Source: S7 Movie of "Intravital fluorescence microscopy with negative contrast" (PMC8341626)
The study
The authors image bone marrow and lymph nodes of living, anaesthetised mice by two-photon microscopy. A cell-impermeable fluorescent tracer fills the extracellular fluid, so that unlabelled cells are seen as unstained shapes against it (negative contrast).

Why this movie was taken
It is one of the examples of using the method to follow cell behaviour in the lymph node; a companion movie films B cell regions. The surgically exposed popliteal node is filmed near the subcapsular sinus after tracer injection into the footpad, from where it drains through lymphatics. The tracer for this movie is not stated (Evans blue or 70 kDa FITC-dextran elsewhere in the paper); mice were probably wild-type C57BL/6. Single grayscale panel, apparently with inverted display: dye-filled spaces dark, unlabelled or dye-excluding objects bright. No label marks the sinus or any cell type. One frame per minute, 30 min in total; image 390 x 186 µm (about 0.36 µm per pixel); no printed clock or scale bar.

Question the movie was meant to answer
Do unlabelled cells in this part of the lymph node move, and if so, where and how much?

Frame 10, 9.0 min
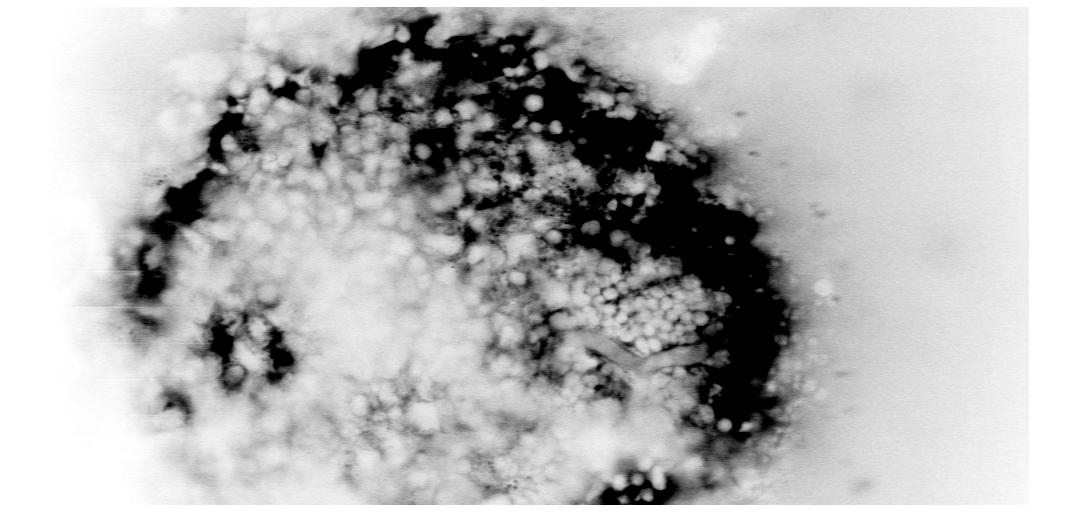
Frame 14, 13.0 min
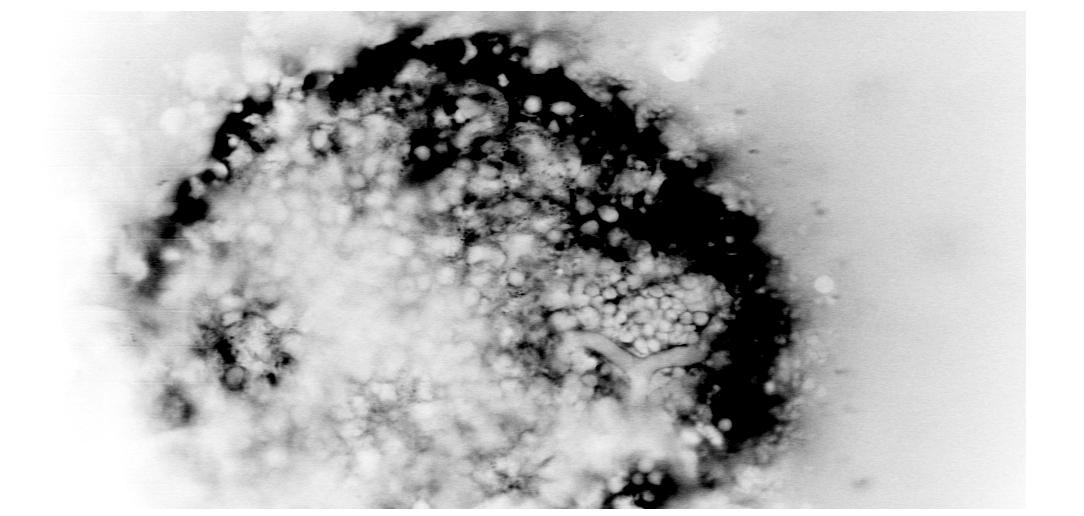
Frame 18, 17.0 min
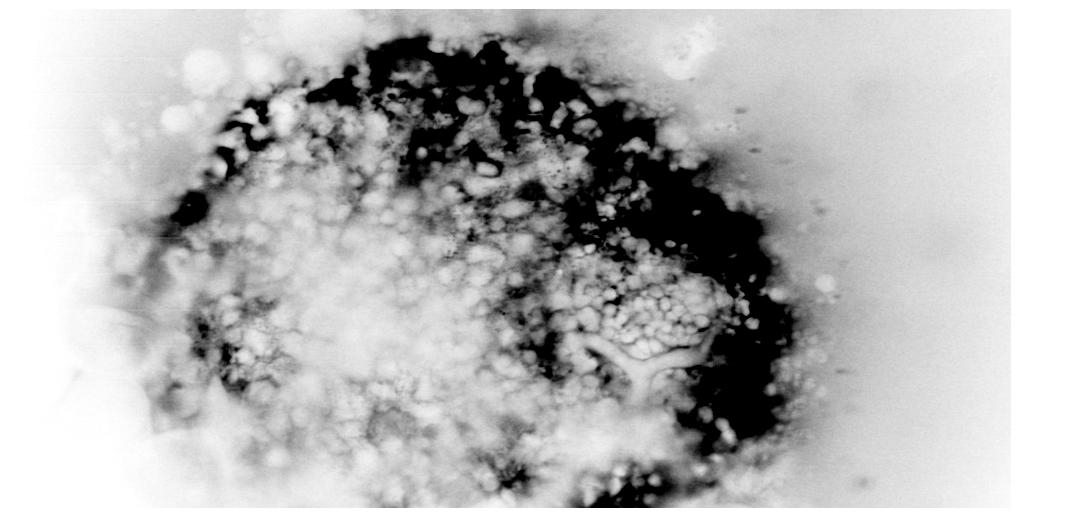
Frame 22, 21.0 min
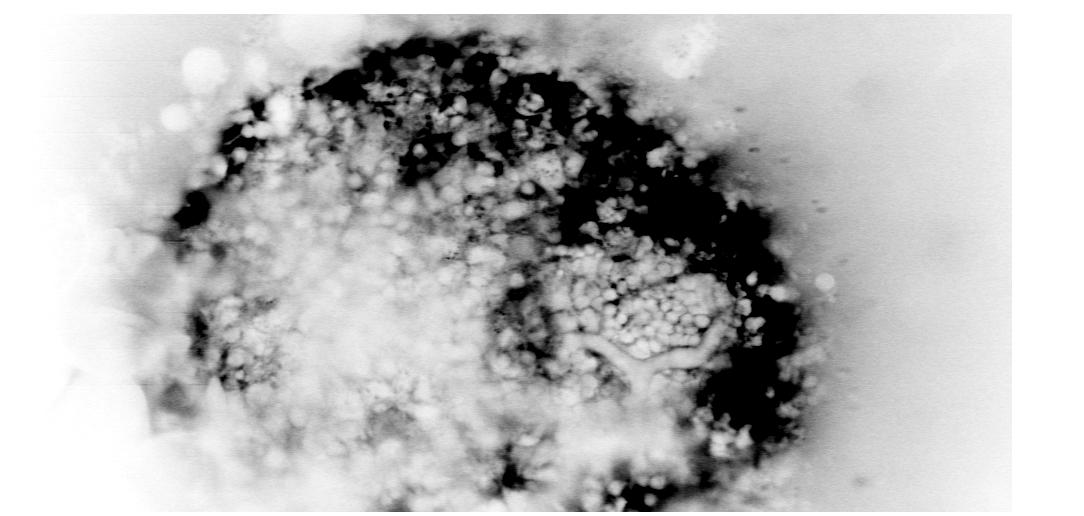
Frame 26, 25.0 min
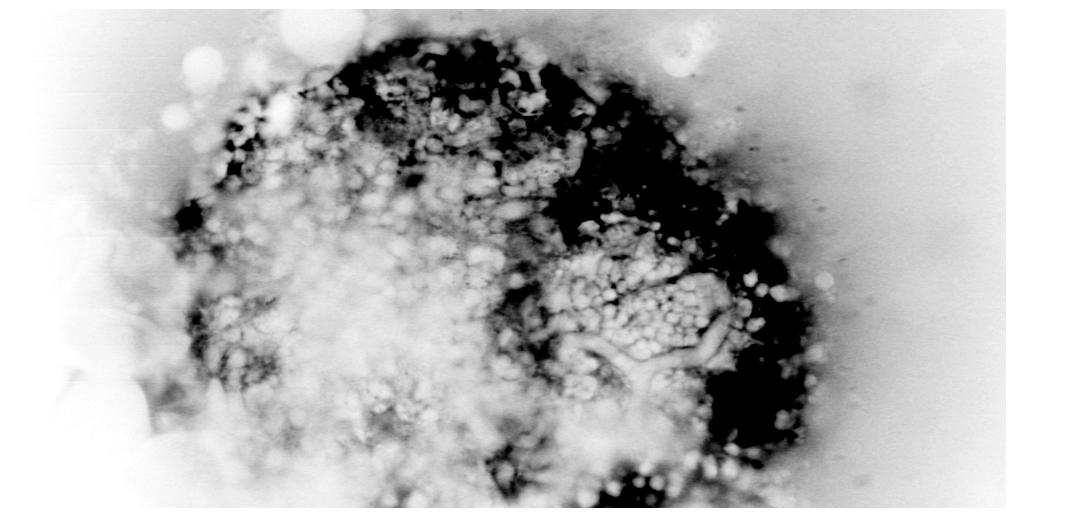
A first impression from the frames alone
Several long-stationary sinus cells are lost or reorganised together within a few minutes. Seen: the ragged mass holds its place for about 15 min and the pair at the inner margin for about 13 min. Between about 14 and 18 min the mass breaks into separate round pieces and the pair is replaced by irregular profiles. The notes report these separately; their near coincidence after a long stable period is what stands out. Known: in other work, sinus macrophage layers can be disrupted during inflammation or neutrophil swarming. Inference: a local trigger such as surgery, dye load, laser exposure or arriving cells may have detached the residents together. A local tilt could also remove several objects at once.

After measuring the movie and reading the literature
One sinus mass breaks up; its neighbours stay
In one movie of a living mouse lymph node, one irregular object that had sat still in the lymph-filled sinus for about 15 minutes came apart over about two minutes, while the neighbouring pair of cells said to vanish with it changed outline but stayed in place.

What cannot be tested comes first: this is one plane, one frame a minute, no labels, one mouse. Cell type, death, detachment and any trigger are therefore untested.

The finding names two things lost together in the sinus. One of the two is lost. An irregular mass in the inner sinus keeps its shape for about 15 minutes, with a first weakening at frames 12-13, and then comes apart: its match to its earlier shape goes from 0.75 in frame 15 to 0.58, 0.33 and 0.24 in frames 16-18. Its largest piece shrinks from about 1000 pixels to about 300, leaving separate pieces mostly 4-8 µm wide.

The pair of round cells is not lost. Its outlines change over the same minutes, which is probably what the first reader saw, but both positions stay occupied and grow brighter, then merge into a larger group at the follicle edge.

Could the mass simply have left the plane? The movie drifts, with a step at frames 12-13. At the main break, close neighbours on several sides still match at 0.95-0.99 while the mass matches at 0.48. That favours a local change. The frame 5 excursion, which the mass survived, is weaker evidence than it looked, because its plane does not match frame 17. A tilt or lift of this object remains possible.

Was the timing shared? Evidence is mixed. Choosing stationary objects on frames 1-8 only, 4 of 6 are lost in frames 15-18 at two thresholds, 3 of 5 and 5 of 12 at two others. This bunching counts for the first reader. Against it, 7 of 11 strictly isolated objects stay, the bunching follows a plane step, losses also pile up after any baseline I choose, and equally abrupt steps occur in 25 of 63 sinus windows. The B-region movie shows almost no such turnover but has too few sinus objects to be a fair control.

The best-supported account is an ordinary rearrangement of one clump in a busy sinus (about 50%), with plane drift next (about 30%). Growing crowding does not explain the timing: dye area is flat over frames 13-19.

The source paper reports only greater motility in the sinus; its figures for this method are static or diagrams. Nearest known is PMC6881817, swarms beside sinus macrophages after vaccine. A labelled z-stack time-lapse would settle it. Interest is low.

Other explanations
1. Drift or tilt of the imaged plane (about 30%). FOR: a real plane/tissue step at f12-13, just when the mass first weakens, and several upper-sinus objects fade within the next few frames; progressive appearance of vessel; single plane; f5 is not a matched control. AGAINST: close neighbours hold at 0.95-0.99 at the main step; separate pieces are seen in the same place; 7 of 11 isolated objects stay.
2. A shared event that loosens several sinus cells, such as swarm, laser or surgical trigger (about 10%). FOR: 4 of 6 early-stable objects are lost in f15-18 at two thresholds; cells gather at the follicle edge later. AGAINST: pair stays; 7 of 11 stay; bunching is threshold-dependent (5 of 12 at the strictest), was found after viewing and follows a plane step; no converging tracks measured.
3. Death or fragmentation of one macrophage (about 10%). FOR: ragged, stationary, small pieces. AGAINST: no label or death dye; published losses take hours after adjuvant (PMC6262026).
4. Lateral drift or repeated frames: rejected; whole-frame shifts 0.3 px or less per step over f14-19, no duplicates.

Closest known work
Nearest opened: PMC6881817 (passages), neutrophil swarms with macrophages in the subcapsular sinus after influenza vaccine, citing earlier work that linked swarm growth to removal of sinus macrophages. Same place and possibly similar look; differs in labelled cells, a vaccine stimulus and hours-scale timing.
PMC6262026 (passages): sinus macrophages die from about 4 h after adjuvant; identified cells, different stimulus and timing.
PMC3365896 (passages): sinus macrophages fragment, mainly during tissue preparation; lymphocytes crawl on them.
PMC6754587 (passages): neutrophils patrol resting popliteal nodes at 5.8 µm/min and respond to laser damage.
PMC8341626 (source): general motility only.
PMC7048855, PMC5017864: abstracts in search only, not opened. PMC2569002: not available, unchecked.
Left as new: only an unlabelled, minute-scale view of one stationary mass coming apart without a deliberate immune stimulus.

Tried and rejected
Joint loss of mass and pair: rejected, the pair's positions stay occupied. My earlier statement that losses are simply scattered was too strong: non-overlapping objects show bunching near f13-18, partly a selection effect and confounded by the f12-13 plane step; no p value given, as the interval was chosen after viewing. f5 as proof against defocus: weakened, since it is not a matched plane. Crowding as timer: not supported by flat dye area in f13-19. Isolated-object counts near the mass peak at 16 in f16-17, but this includes the pieces themselves and varies with focus, so no influx is claimed. Lateral drift and duplicates: rejected. The pair was mostly outside the isolated-object count because its right part joins the follicle edge; it was tested separately.

